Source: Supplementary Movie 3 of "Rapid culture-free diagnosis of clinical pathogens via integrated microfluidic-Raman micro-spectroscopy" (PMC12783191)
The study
The authors build a chip that desalts a liquid sample and passes it over electrodes carrying an AC voltage (dielectrophoresis), intended to collect microbes before single-cell Raman measurement. They test it with several bacterial and Candida species.

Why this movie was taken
It is one of a set made with nine clinically isolated species, one per movie; this one is Klebsiella oxytoca, a Gram-negative bacterium. Cells were stained with BactoView Live Red, a red fluorescent dye (shown in grey), and suspended in deionised water at about 5000 CFU/ml. Flow was 200 µl/min by the Methods (the movie legend prints mL/min); voltage 40 V. The single view shows the interdigitated electrode array, with electrodes 20 µm wide; the paper does not say whether the bright or dark stripes are electrodes. The printed clock runs from 1 to 130 s, in 130 frames. The legend gives AC on at 5 s and off at 125 s, but also says on at the beginning and off at the end. No scale bar; flow direction not stated.

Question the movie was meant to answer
How do the stained cells behave over the electrode array before, during and after the voltage is applied?

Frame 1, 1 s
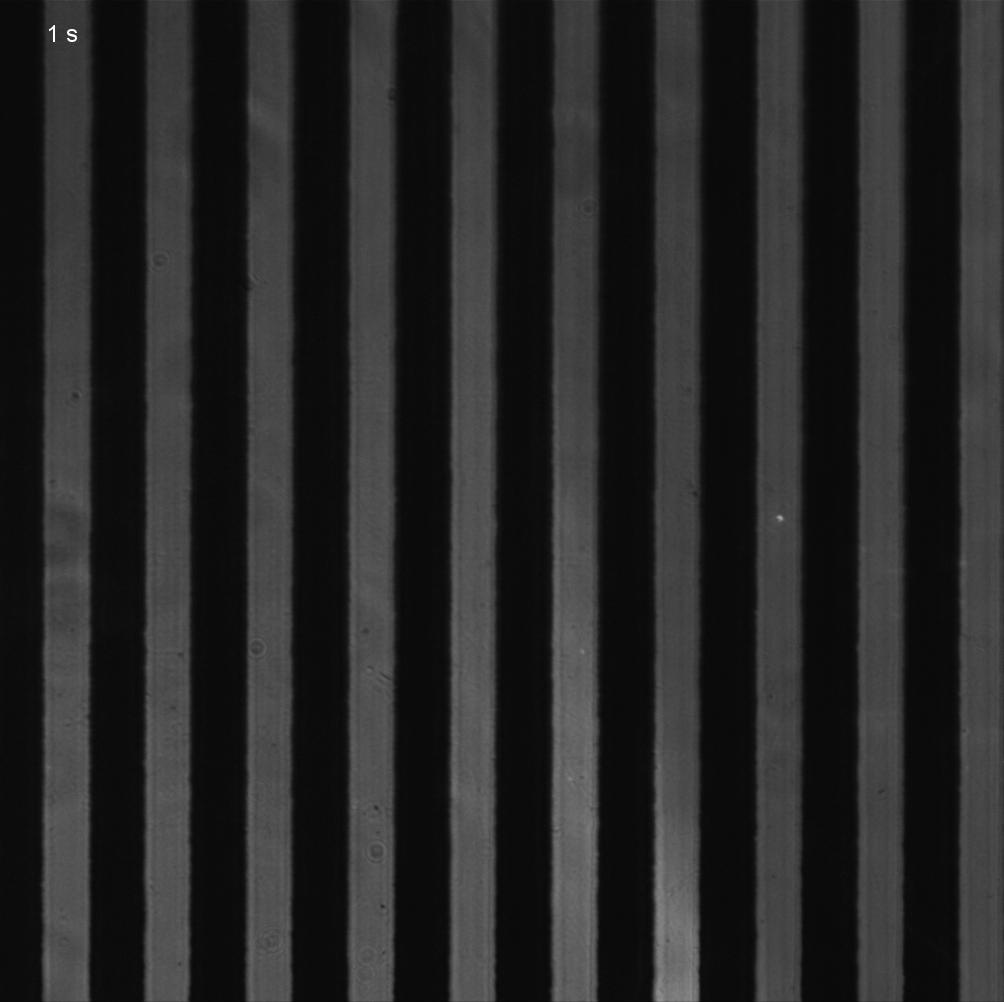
Klebsiella oxytoca is a non-motile, usually capsulated Gram-negative rod, so any travel over this array must come from the flow, the electric field, settling or Brownian motion. Its plasma membrane insulates, while its cytoplasm is rich in ions and its wall and capsule carry mobile counter-ions. In deionised water, an AC field at a suitable frequency should therefore polarise the cell more strongly than the liquid around it. Such a cell is drawn toward the steepest field, generally at electrode edges (positive dielectrophoresis), and stays there if the pull and surface contact beat the drag of the flow. The movie tests whether that happens here and whether the hold depends on voltage. The dye reports where stained material is, not whether a cell is alive or can grow.

At 1 s the array is almost empty of cells. One compact bright spot, probably a stained cell or small clump, lies within a bright stripe, away from its edges, with a few much fainter points elsewhere; none form rows along the stripe borders. That fits a dilute suspension before capture, and the 5 s switch-on, though the legend's other timing leaves the field state uncertain. A single frame cannot show whether the spot is drifting or already stuck.

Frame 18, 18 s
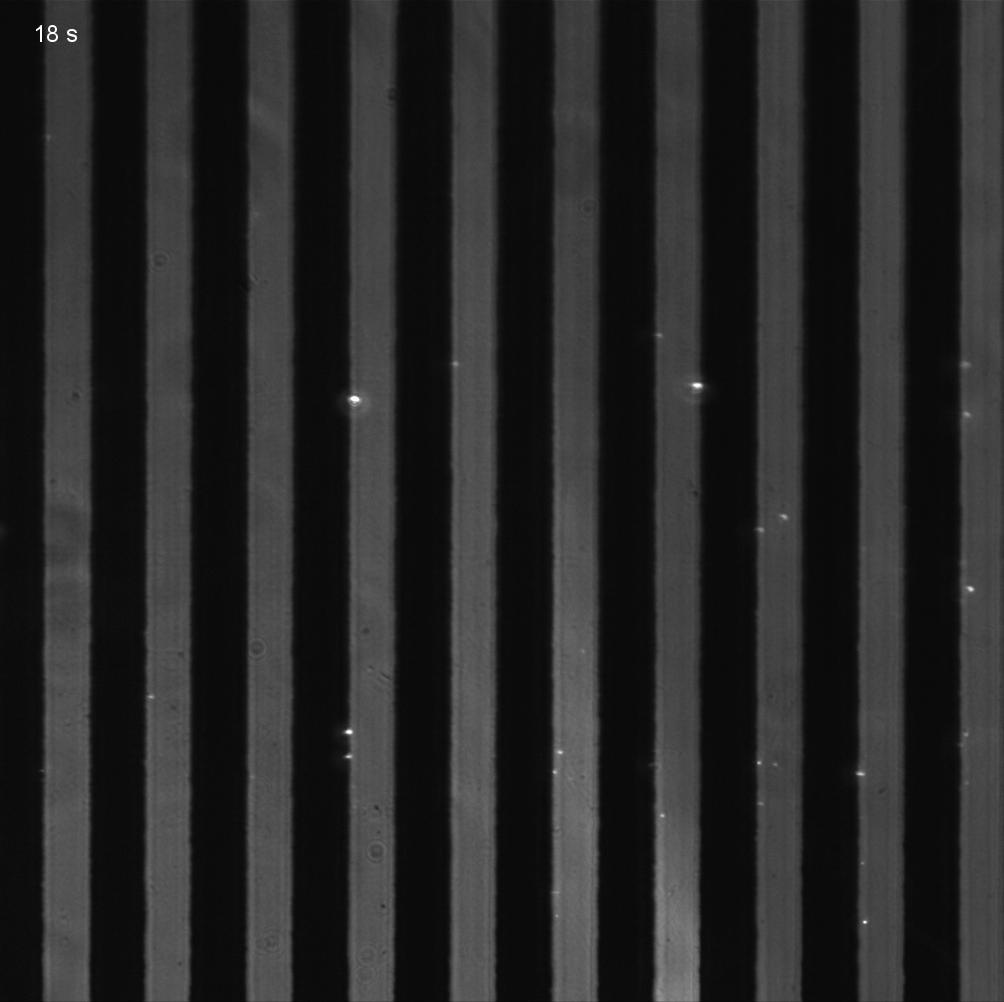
K. oxytoca cells are now collecting on the array, as expected if the field polarises them and pulls them toward the steepest gradient. The cell present at 1 s gives the first sign of the field. It stays put through 5 s, shifts about 1.5 µm within its stripe between 5 and 7 s without changing its total brightness, and then holds the new position. It was probably attached to the surface, loosely enough to be tugged. The stripe borders stay bare through 7 s, the first edge-bound spots appear at 8 s, and by 18 s about two dozen stained spots, many faint, sit mostly on borders. Late arrival of cells could explain the bare borders but not the shift of a cell already there, so a switch-on at about 5 to 6 s fits better than a field on from the start.

Most captured cells line one side of the bright stripes, probably because flow and field together favour one edge. Several hold position for seconds, so attraction beats drag there. Others shift, fade or vanish, including an early one on the first stripe, so some holds are weak. The brightest, haloed spots may be small clumps, on which the pull is stronger.

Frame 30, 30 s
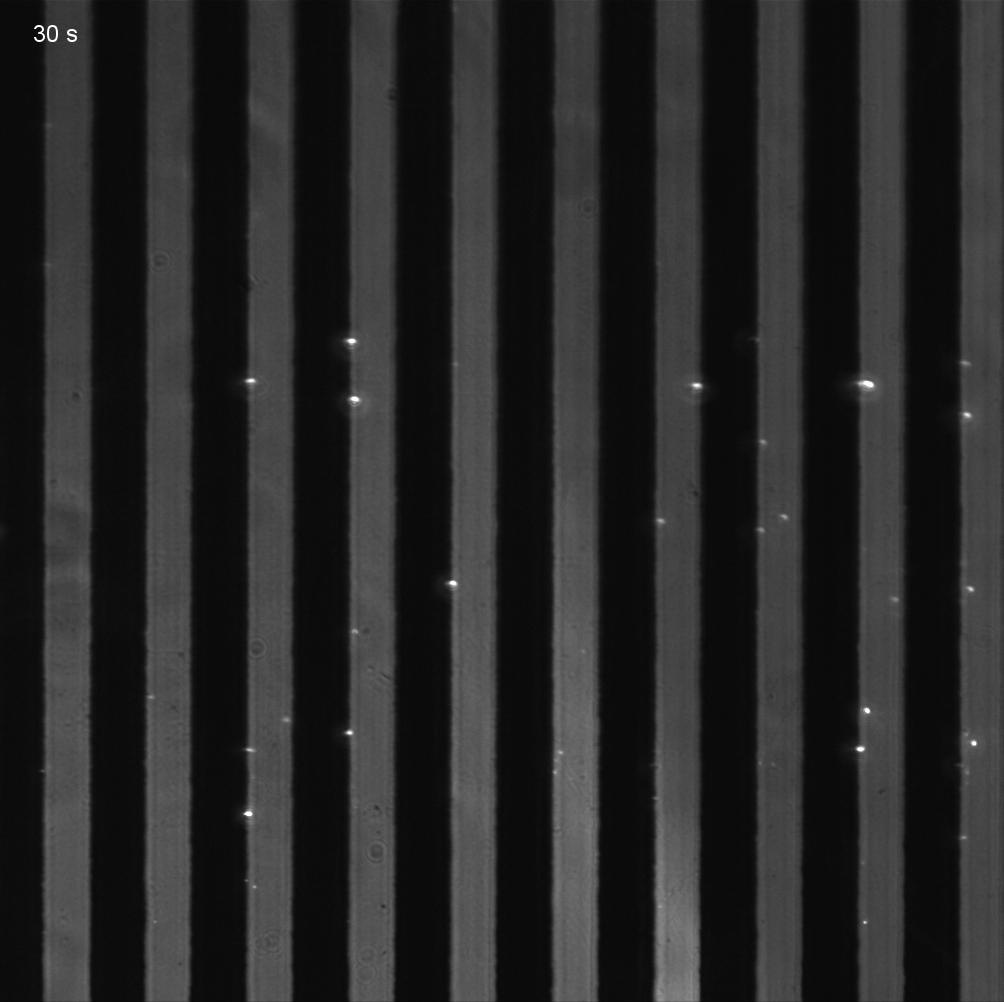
K. oxytoca cells keep accumulating because new arrivals outnumber losses; 12 s is far too short for division to contribute. Compact bright spots rise from about seven at 18 s to about a dozen at 30 s, still mainly along the same side of the bright stripes. The favoured position therefore holds for new cells as well as the first ones.

Holding strength differs between cells. Several stay put throughout, while others let go: one of a neighbouring pair leaves by 24 s, and a bright spot seen at 20 s is gone by 22 s. Brightness therefore does not guarantee retention. Local field, orientation, height above the surface and adhesion probably all matter. Released cells may be recaptured at another edge, but the spots cannot be matched confidently.

The brightest newcomer, at 30 s, is elongated across the stripe border. It may be a pair or clump aligned with the field, though motion during exposure could look similar.

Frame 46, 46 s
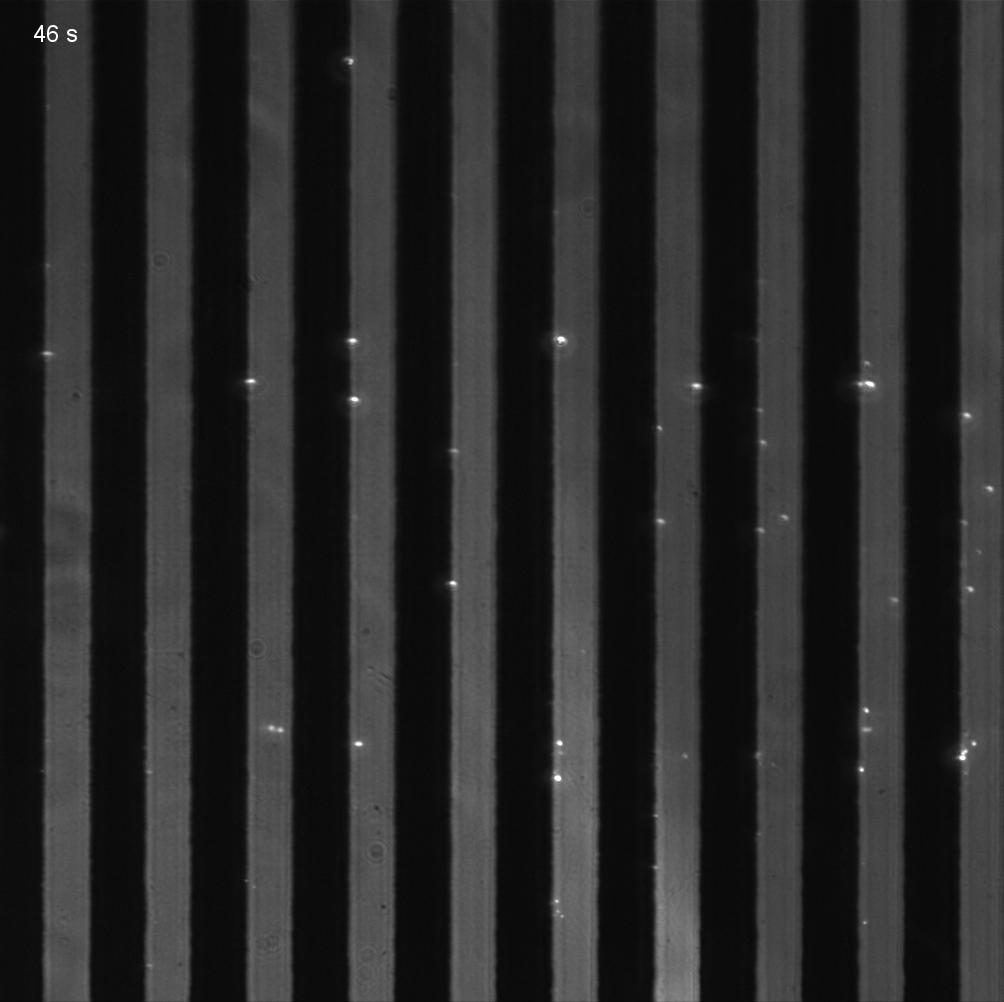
K. oxytoca cells are still being captured faster than they are lost. Compact bright spots rise from about a dozen to nearly twenty, mostly on the same favoured borders, and much border remains empty, so arrivals probably limit the rate rather than space.

Most of the brightest cells present at 30 s have not moved, so either the field or adhesion holds them firmly. Others are still mobile. A probable clump on the sixth stripe holds one place from 31 to 35 s, then sits roughly 10 µm further along its border at 36 s with a smaller halo. It therefore hopped in a second or less and may have shed material. A bright cell leaves the third stripe as one appears on the matching border of the second. At 34 s both places are partly lit and their summed light equals that of the cell at 33 s, so this is very probably one cell caught in both places during a single exposure: released, then recaptured one stripe on.

New cells also appear beside held ones. The elongated spot now resolves into at least two bodies across the border, which supports a pair or clump over motion blur. Polarised cells can attract one another along field lines, though shared field hot spots could also group them.

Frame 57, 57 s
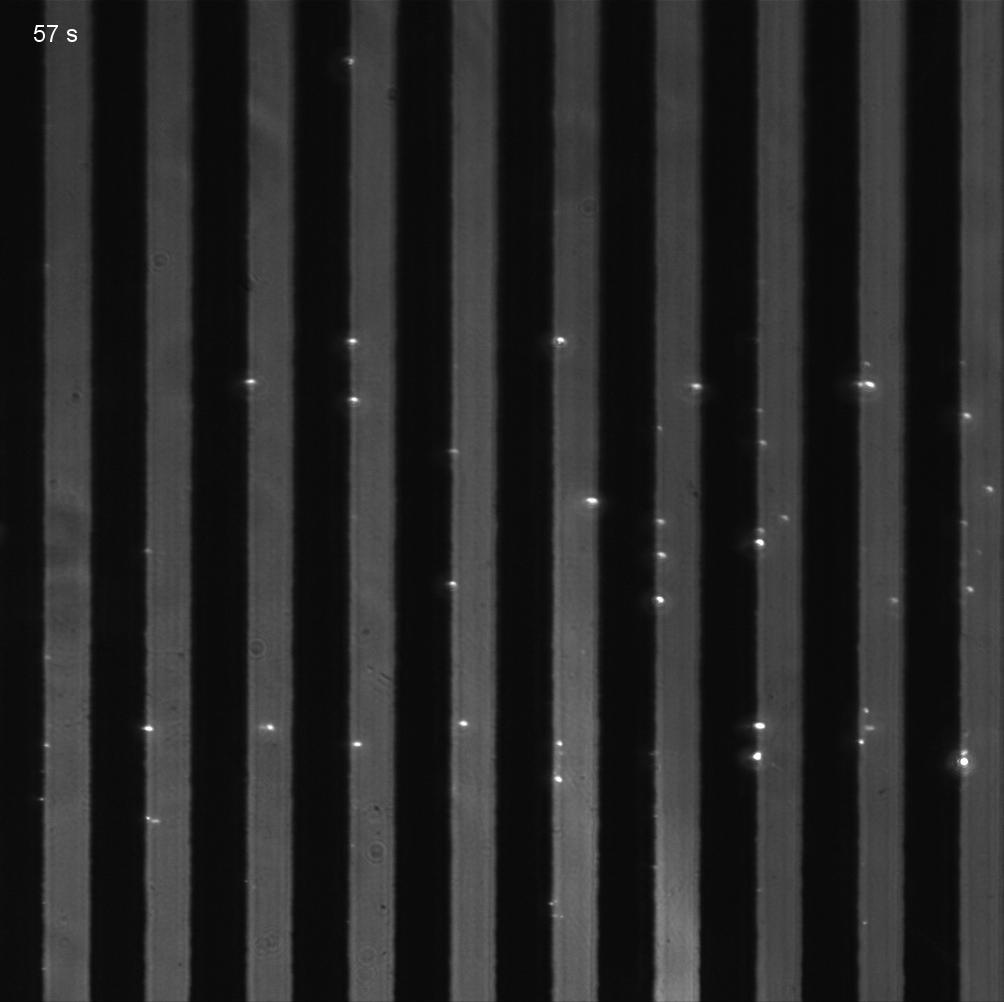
K. oxytoca cells are still being captured faster than they are lost: compact bright spots rise from about twenty to about twenty-five. At least six bright newcomers settle between 51 and 57 s, and several then hold position. Each goes from absent to held between views 1 to 2 s apart, so the final pull-in is quick. Most take the favoured borders, but one lodges near the opposite edge of its stripe, so that edge can hold cells too. Few cells hold in the upper third, probably because the flow delivers them unevenly.

Holding remains reversible. The multi-spot group at the last stripe sheds several members between 48 and 49 s, leaving one compact spot with faint neighbours, and a bright arrival joins there by 53 s; a lone cell on the first stripe is gone by 57 s. On the ninth stripe a bright cell at 46 s has gone by 47 s, leaving only a fainter spot farther from two held neighbours. Two bodies sit closer to those neighbours at 48 s, and only the nearer stays from 49 s. This looks like several cells exchanging places in quick steps, not one sliding along the edge. Attraction to cells already held, or a local field maximum, could explain why the survivor stopped there.

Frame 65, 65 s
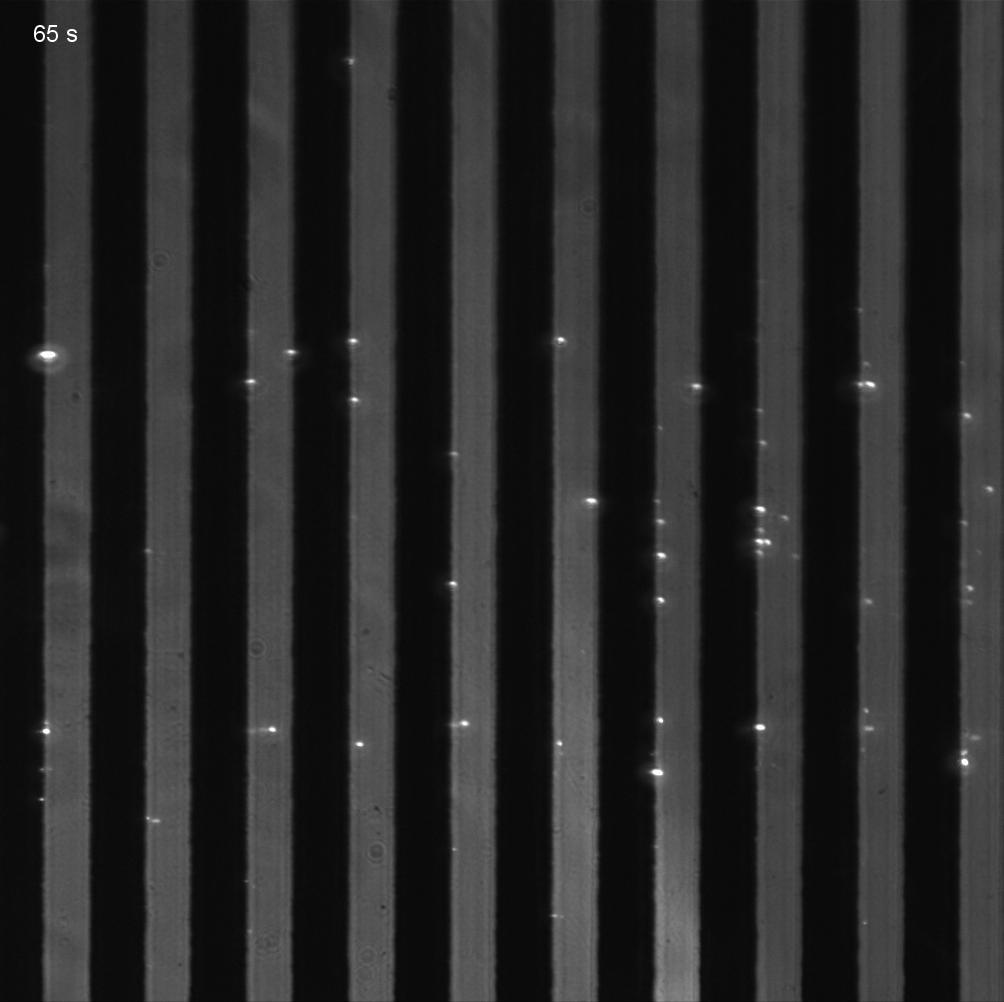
K. oxytoca cells continue to accumulate: arrivals still outnumber releases, and edge-bound spots of all brightness increase by roughly a fifth in these 8 s. Two moves suggest which way the liquid carries them. A cell held on the second stripe until 60 s is gone at 61 s, and one appears at the same level on the first stripe's favoured border. At 60 s both places are partly lit, as expected if one cell moved during that exposure. Another crosses the ninth stripe between 64 and 65 s, from its opposite edge to its favoured one, with unchanged brightness. Both move toward the first stripe, so flow probably runs across the electrodes that way, and a released cell can be recaptured at the next edge.

On the eighth stripe, one bright cell becomes a tight group as neighbours join between 58 and 65 s. Attraction between polarised cells or a shared field hot spot could explain this. A very bright, haloed body on the first stripe at 65 s is probably a clump; it has only just appeared, so its retention is untested.

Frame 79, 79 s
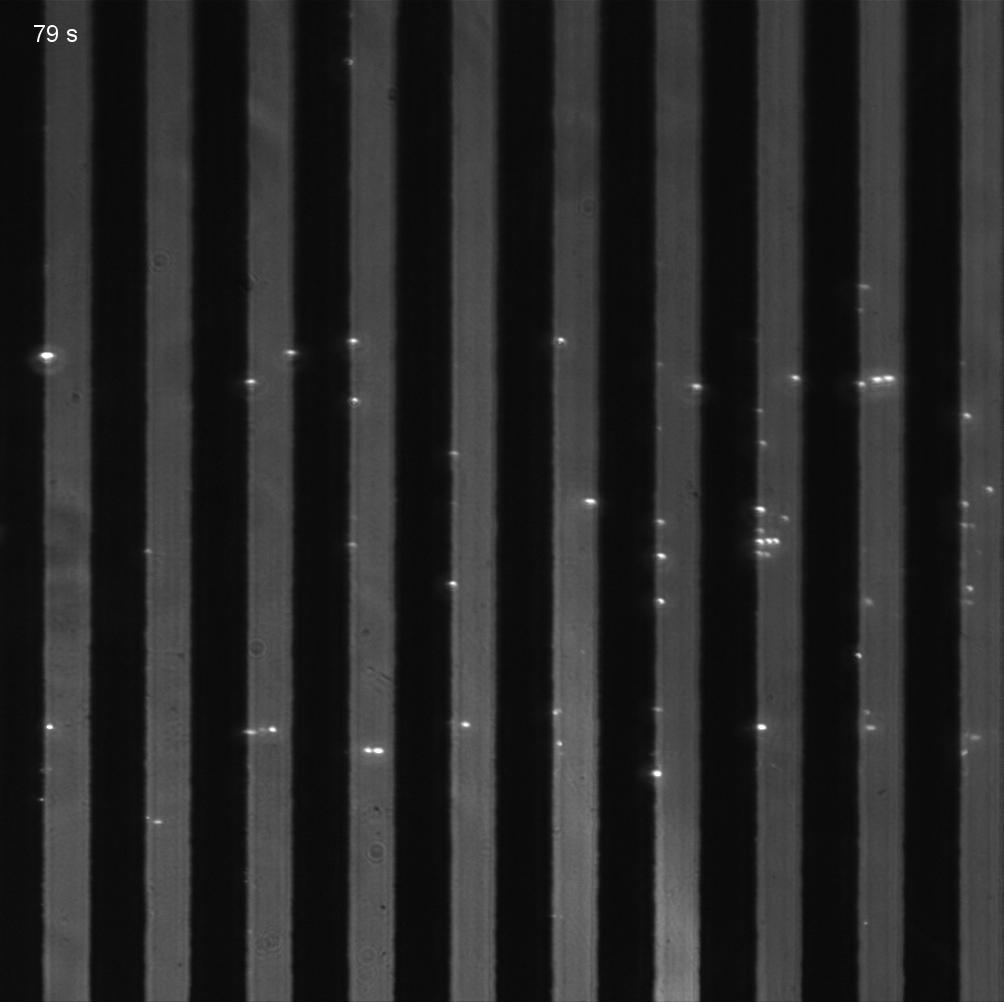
K. oxytoca cells are now adding to cells already held as well as taking bare border, and several groups line up across the stripes. On the ninth stripe a tight group becomes a row of three by 67 s. On the eighth, a cell appears beside the group at 74 s; by 75 s it is gone and the row has gained a third member at that end, so it probably docked. Similar rows form on the third and fourth stripes. This favours attraction between polarised cells ("pearl chaining") over shared hot spots alone, because field lines near electrode edges run crosswise. Flow probably shares that axis, so it may help align them.

Release continues: a bright tenth-stripe cell is lost between 77 and 79 s. A seventh-stripe cell gives way to a dimmer, elongated spot as a brighter one appears at nearly the same level on the sixth, again consistent with flow toward the first stripe. The haloed clump on the first stripe has held for 14 s, so its capture is firm.

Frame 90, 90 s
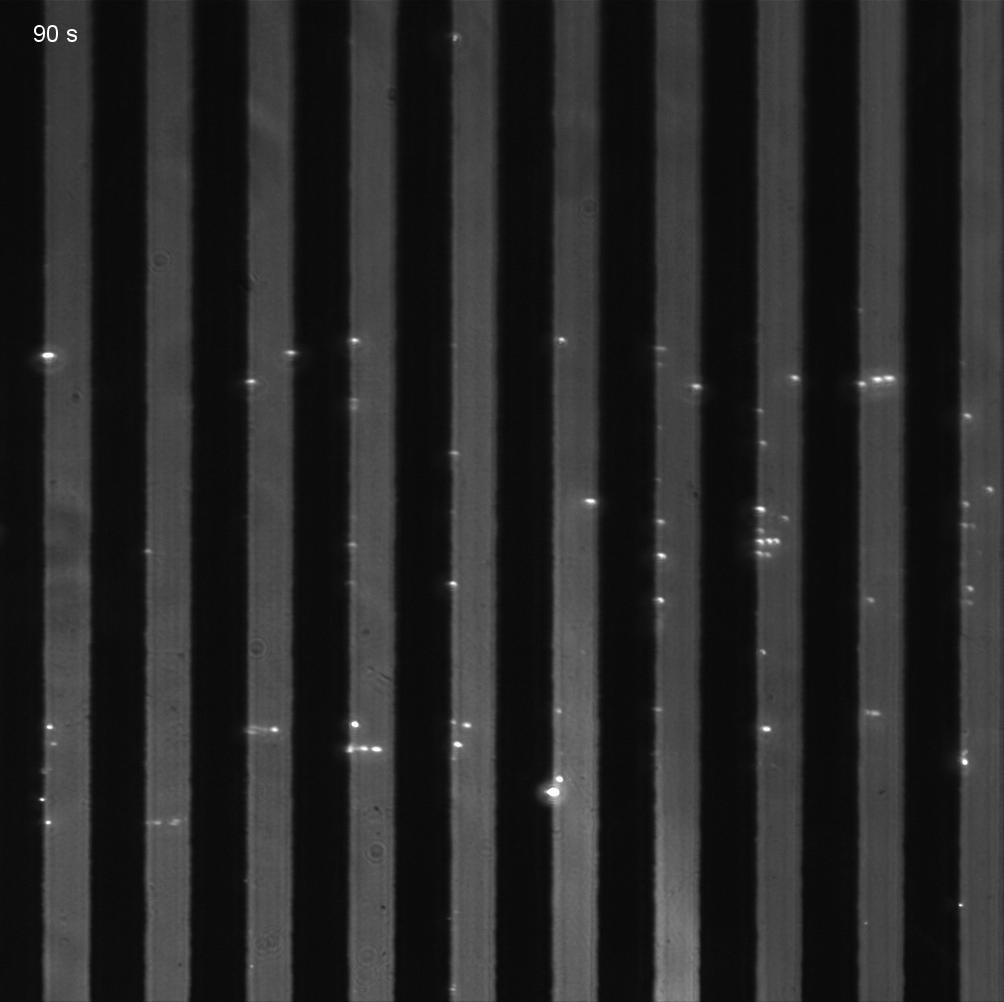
K. oxytoca cells are now moving from stripe to stripe as well as collecting. A bright cell held on the fifth stripe at 80 and 81 s is gone by 82 s, when the fourth-stripe pair has become a brighter row of three, so it probably docked there. A bright seventh-stripe cell gives way to one on the sixth: at 83 s both places are lit at about half strength, together matching the original cell, so this is very probably one cell caught in transit. Two more likely transfers, fifth to fourth and ninth to eighth, are complete by 89 s. All run toward the first stripe, strengthening the inferred flow direction. The favoured border is therefore the downstream side of each bright stripe, or equally the upstream side of each dark one.

Older rows barely change and the first-stripe clump has held about 25 s, whereas a bright seventh-stripe newcomer stays only from 84 to 89 s. Perhaps surface contact strengthens with time, or weakly placed cells simply leave first. Captures exceed losses. A large, haloed probable clump has just reached the sixth stripe, so its hold is untested.

